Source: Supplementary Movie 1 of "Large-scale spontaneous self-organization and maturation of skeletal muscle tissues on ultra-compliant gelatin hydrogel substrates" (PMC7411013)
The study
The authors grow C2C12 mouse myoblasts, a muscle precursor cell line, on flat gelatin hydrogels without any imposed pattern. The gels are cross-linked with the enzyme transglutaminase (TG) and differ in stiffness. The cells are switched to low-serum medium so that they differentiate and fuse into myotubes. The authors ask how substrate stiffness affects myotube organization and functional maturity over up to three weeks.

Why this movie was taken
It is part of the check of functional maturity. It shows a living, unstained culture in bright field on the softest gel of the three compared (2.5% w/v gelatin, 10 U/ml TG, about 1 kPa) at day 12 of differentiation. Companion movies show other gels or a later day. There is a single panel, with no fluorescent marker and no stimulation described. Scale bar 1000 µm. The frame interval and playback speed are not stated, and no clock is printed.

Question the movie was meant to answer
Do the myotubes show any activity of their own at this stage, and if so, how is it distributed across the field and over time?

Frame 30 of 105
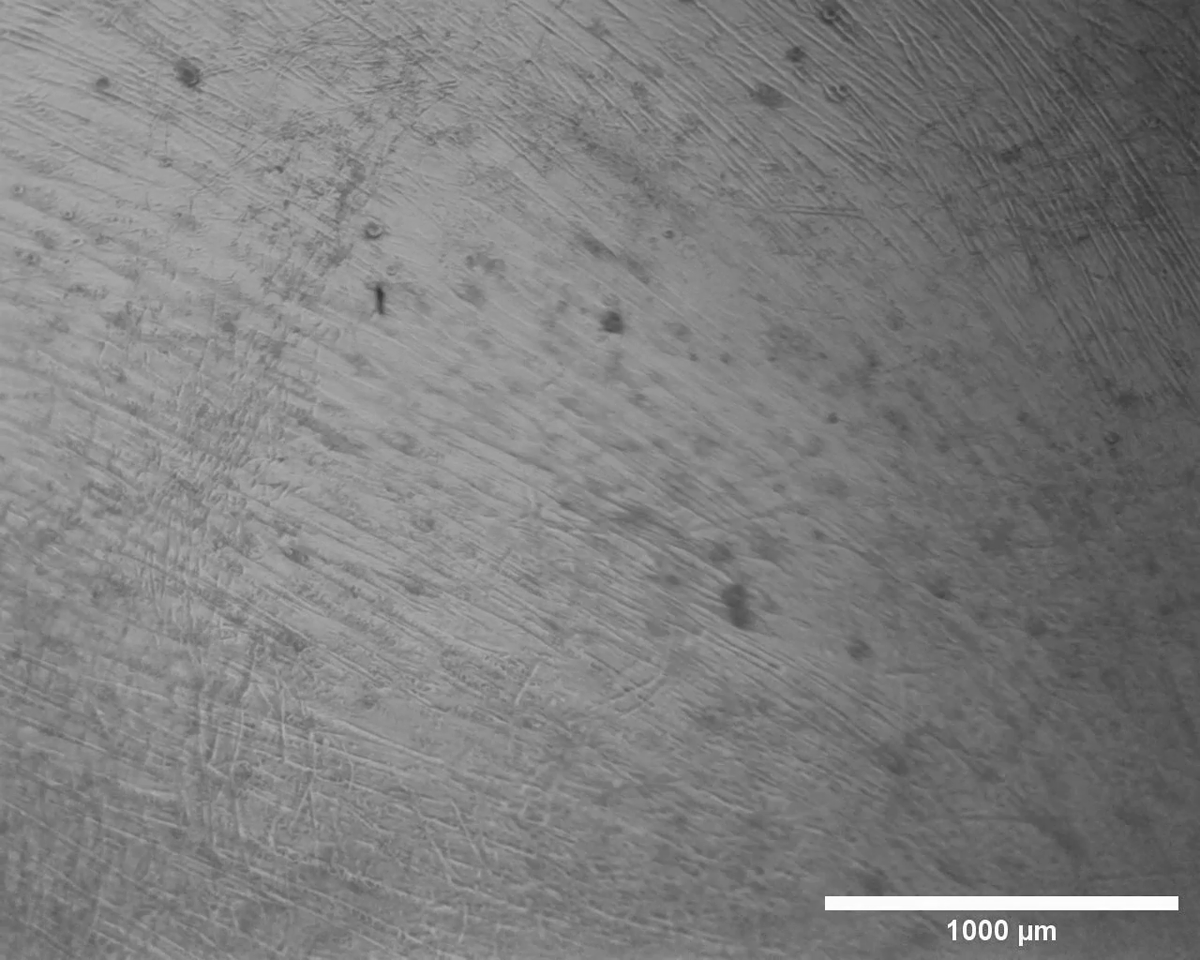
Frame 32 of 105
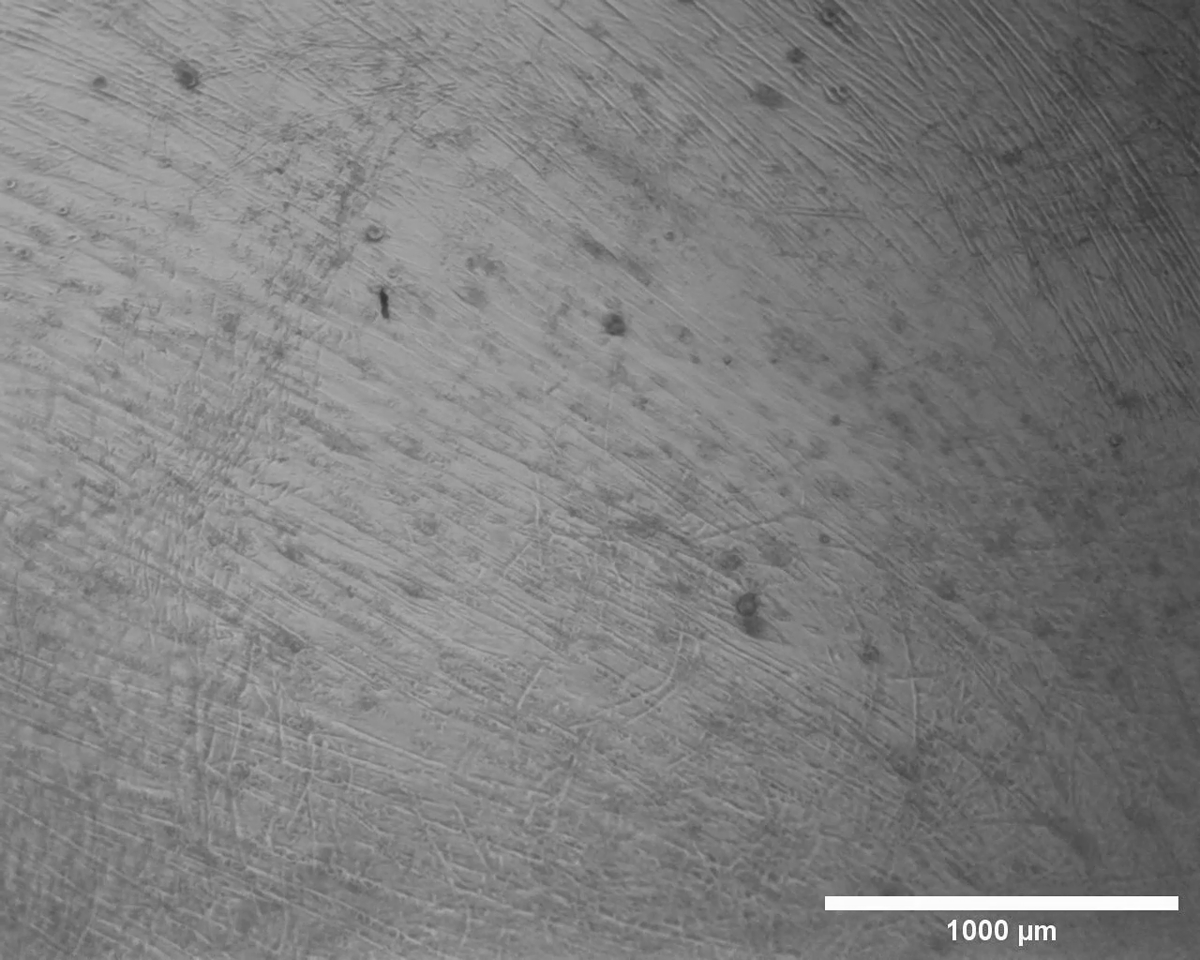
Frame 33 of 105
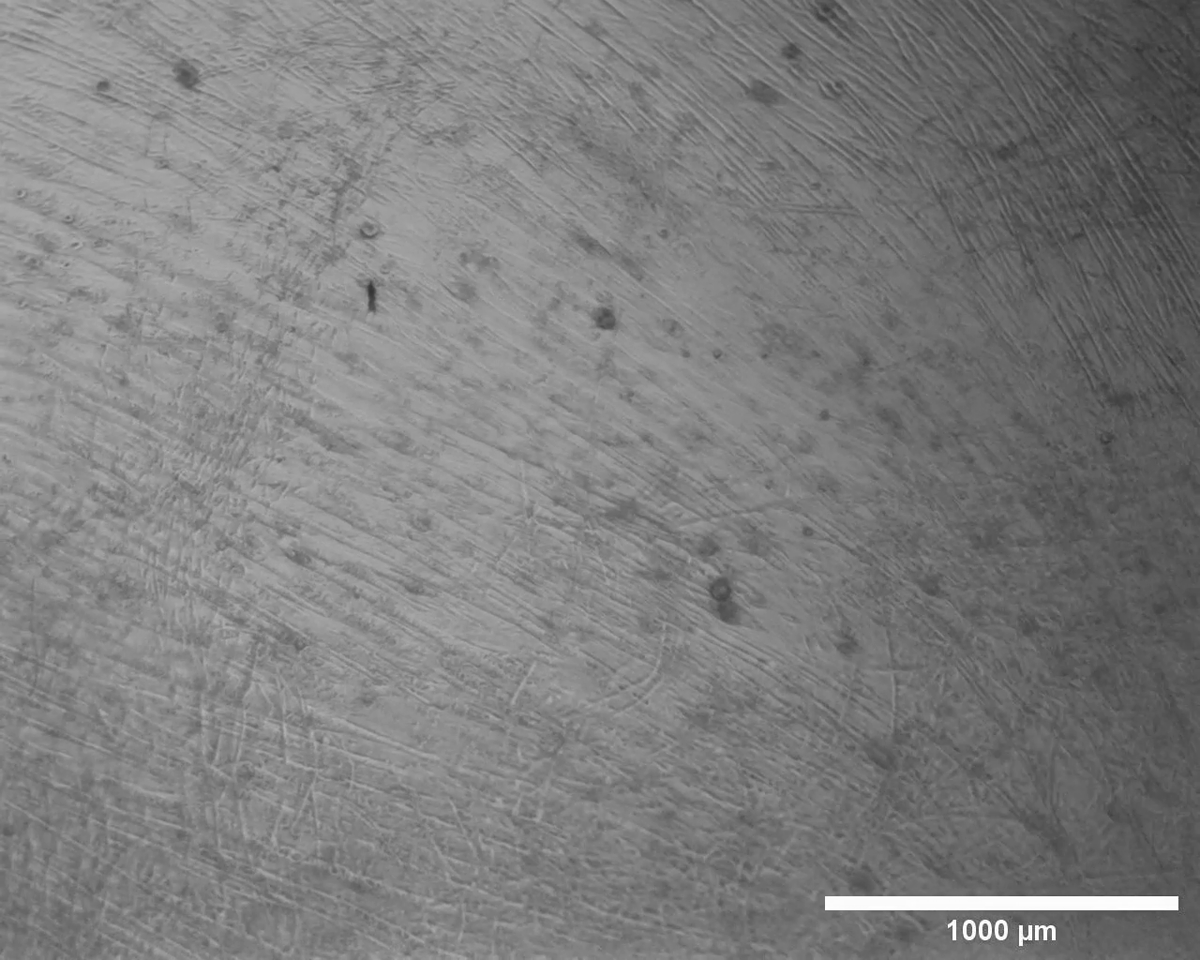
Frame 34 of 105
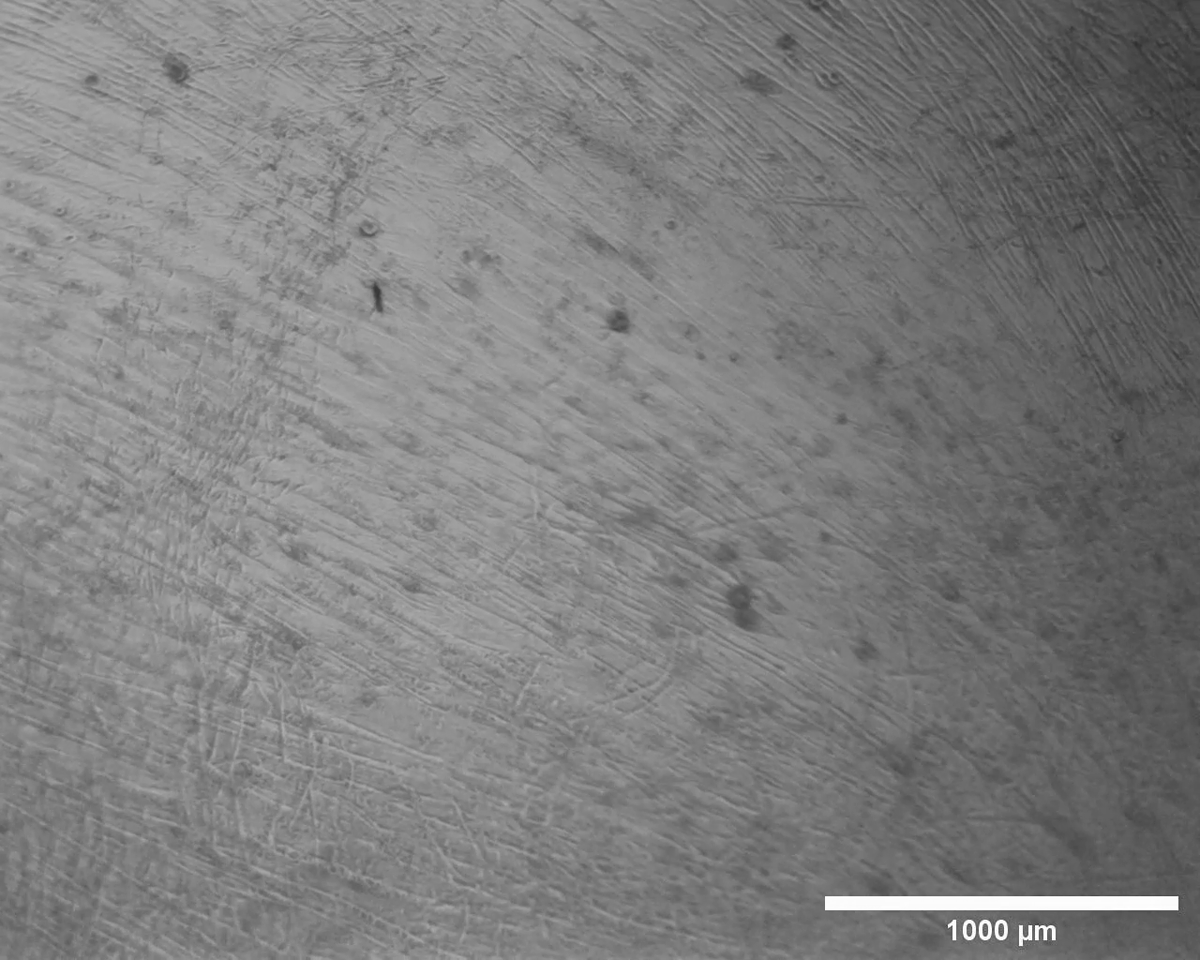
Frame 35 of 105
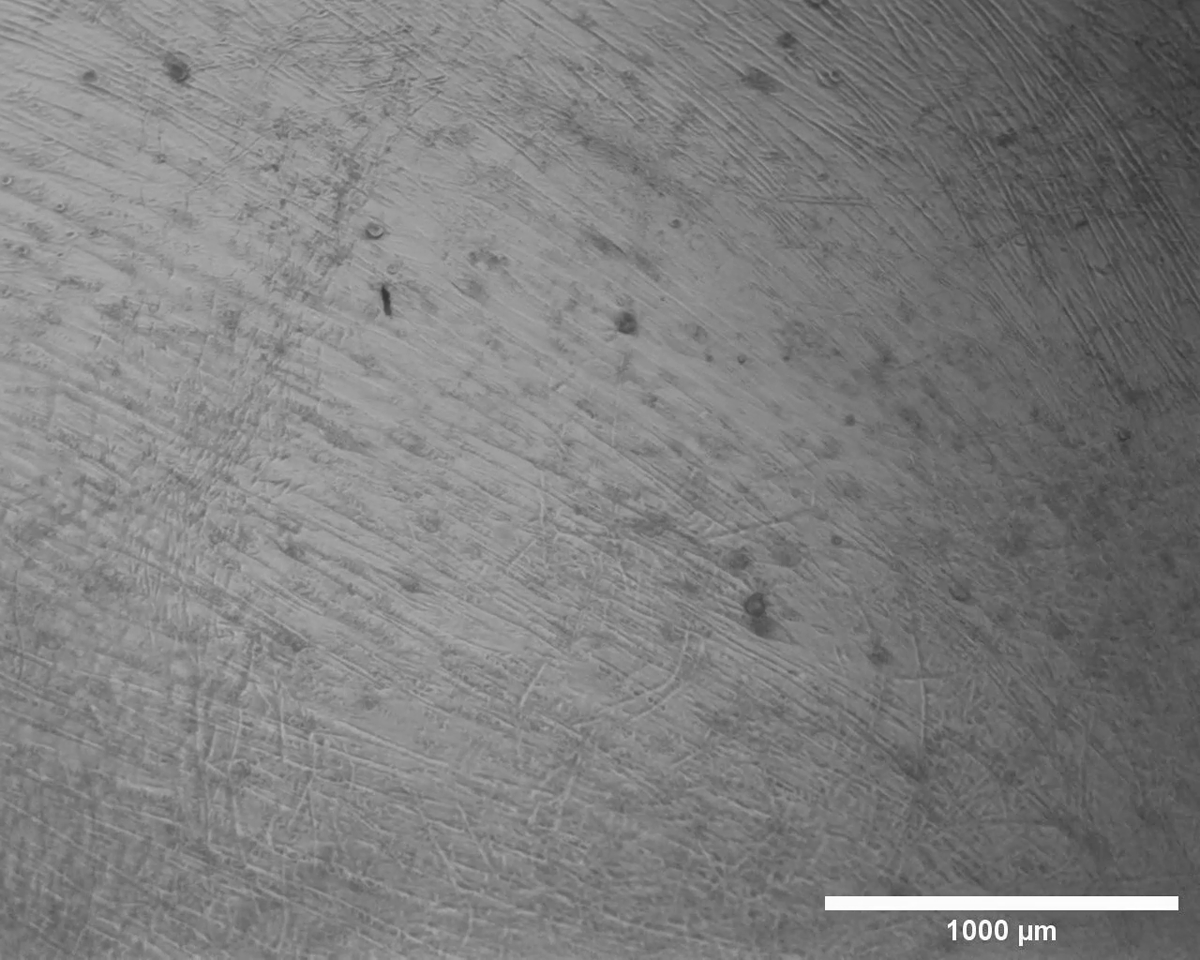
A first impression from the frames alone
A premature beat starts in the upper regions while the lower centre is still relaxing. At frame 32 the upper-right and upper-left bodies are pulled again although the lower centre is recoiling and still about 35 µm from rest. At frame 33 the lower centre is pulled to about 120 µm, its tissue sharp near full excursion. The renewed upper pull follows one frame after the lower-centre peak. Besides a second pacing site, I infer two untested options: an echo, in which excitation returns from the lower centre to upper tissue that has recovered, or mechano-electrical feedback, in which the lower-centre stroke stretches upper myotubes that have already relaxed. It does not follow every beat: the upper right stays quiet after the sixth and seventh twitches (frames 35 and 40).

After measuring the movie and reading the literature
An early muscle twitch repeats the usual sequence
Two twitches of a sheet of cultured muscle fall so close together that the second begins before the first has relaxed; it begins in the upper part of the field, as 16 of the 18 twitches timed in this one movie do, so the movie gives no need for a returning wave or a stretch trigger, although it cannot exclude them.

First, what cannot be tested: this movie shows movement, not excitation. Whether the early twitch was triggered by a returning wave, by stretch or by a spontaneous discharge needs calcium or voltage imaging and a force block. What can be tested is whether the early twitch looks different from the others. It mostly does not.

The sheet of myotubes twitches as a whole. In 16 of 18 timed twitches the upper right is further along its excursion than the lower centre on the rise; in 11 of those it is ahead even in micrometres in a sampled frame. Two twitches, near frames 7 and 80, go against this, with the upper right late.

The reader's event is real. At frame 31 the lower centre is displaced 82 µm and the upper right is falling (29 µm). At frame 32 the upper right is pulled to 51 µm while the lower centre stands at 35 µm, and at frame 33 the lower centre reaches 90 µm, not 120. This is a second beat, 2.4 frames after the first. The lower centre is not simply recoiling at frame 32: relaxation alone would leave about 17 µm.

The same order appears from near rest at frames 45, 91 and 96 (upper right 41-42 µm, lower centre 16-17 µm). A single beat shape, learned without any close pair and timed only from the lower regions, predicts the upper pull in 3 of 3 close pairs with errors of 2-6 µm, against 18-21 µm without a second beat. The quiet upper right after the next two twitches needs no explanation, since no beat was yet due.

One measurement goes against a perfect match. At frame 32 the upper field is 9-10 µm ahead of this prediction, and at frame 33 the upper right is 9 µm below it; the other pairs deviate by 4-5 µm in the same direction. This could be a slightly longer delay after a short pause, but the estimate shrinks to 0.08 frame under another treatment of residual motion.

In the companions, movie 4 has one close pair starting on its usual side, movie 2 has one preceded by a local twitch, and movie 3 moves too little.

The source paper reports the contractions only qualitatively; Fig 4b shows two stills. Electrode-array work already describes culture-wide spikes in aneural myotubes with varying starting points. What is left as new is a mechanical example of it: an ordinary early beat, in one movie.

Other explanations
(1) Echo or re-entry from the lower centre: about 0.08, not excluded. For: the pull comes one frame after the sampled lower peak, and the upper field is up to 10 µm ahead of prediction. Against: the same order starts beats from near rest, and only 3 of 17 intervals are below 3 frames. The decisive test, calcium or voltage imaging, cannot be run.
(2) Mechano-electrical feedback: about 0.06, not excluded. For: the regions are on one deformable gel. Against: strokes with sampled LC peaks of 90-92 µm (f46, f80, f92, f97) are followed by intervals of 7.4, 4.4, 4.95 and 3.6 frames. Force block cannot be run.
(3) Passive tension redistribution with no second beat: below 0.02; LC returns to 90 µm at f33 and the one-beat model fails in 3 of 3 pairs.
(4) A separate site used only for the early beat: about 0.04; its map resembles ordinary beats. Starting order does vary elsewhere: beats 7 and 80, 2 of 18, have the upper right late by about 1.1 and 0.7 frame relative to the usual order.
(5) Frame-order or splice artefact: unlikely at f32 because 3 of 3 pairs agree. A swap of f7 and f8 cannot be excluded for beat 7.

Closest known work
Nearest: PMC6190753 (opened by passages). Mouse primary aneural myotubes on a high-density electrode array: spikes synchronise culture-wide, start from different initiation points and can run from upper right to lower left or the opposite way. Same: spontaneous whole-field events with a spatial order that varies. Differs: electrical recording, primary cells, millisecond delays. Left as new here: only a mechanical, video-rate instance in C2C12 on gelatin, with close pairs that add almost linearly.
PMC5095645 (opened by passages): rat myotubes with concomitant bursts, some propagating, attributed to electrical coupling. Differs: electrical recording, no displacement map.
PMC7411013 (source): contractions reported qualitatively.
PMC12717204 (opened by passages): C2C12 twitching on ultra-compliant gelatin; no onset analysis in those passages.
PMC12143780 (search result only): mechanical extending waves along frog fibres; a lead only.

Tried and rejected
A first dense tracking run returned nothing, apparently a time-out; replaced by a half-resolution grid. Summation of the second beat: rejected, LC at f33, f61, f87 is 90, 90, 90 µm against 92, 90, 92 at f46, f92, f97. Simple one-beat model for each pair: rejected. Rate-dependent lag: suggestive, model-dependent. Onset order in movie 3 not attempted. Frame interval unknown, so no lag was converted to seconds.

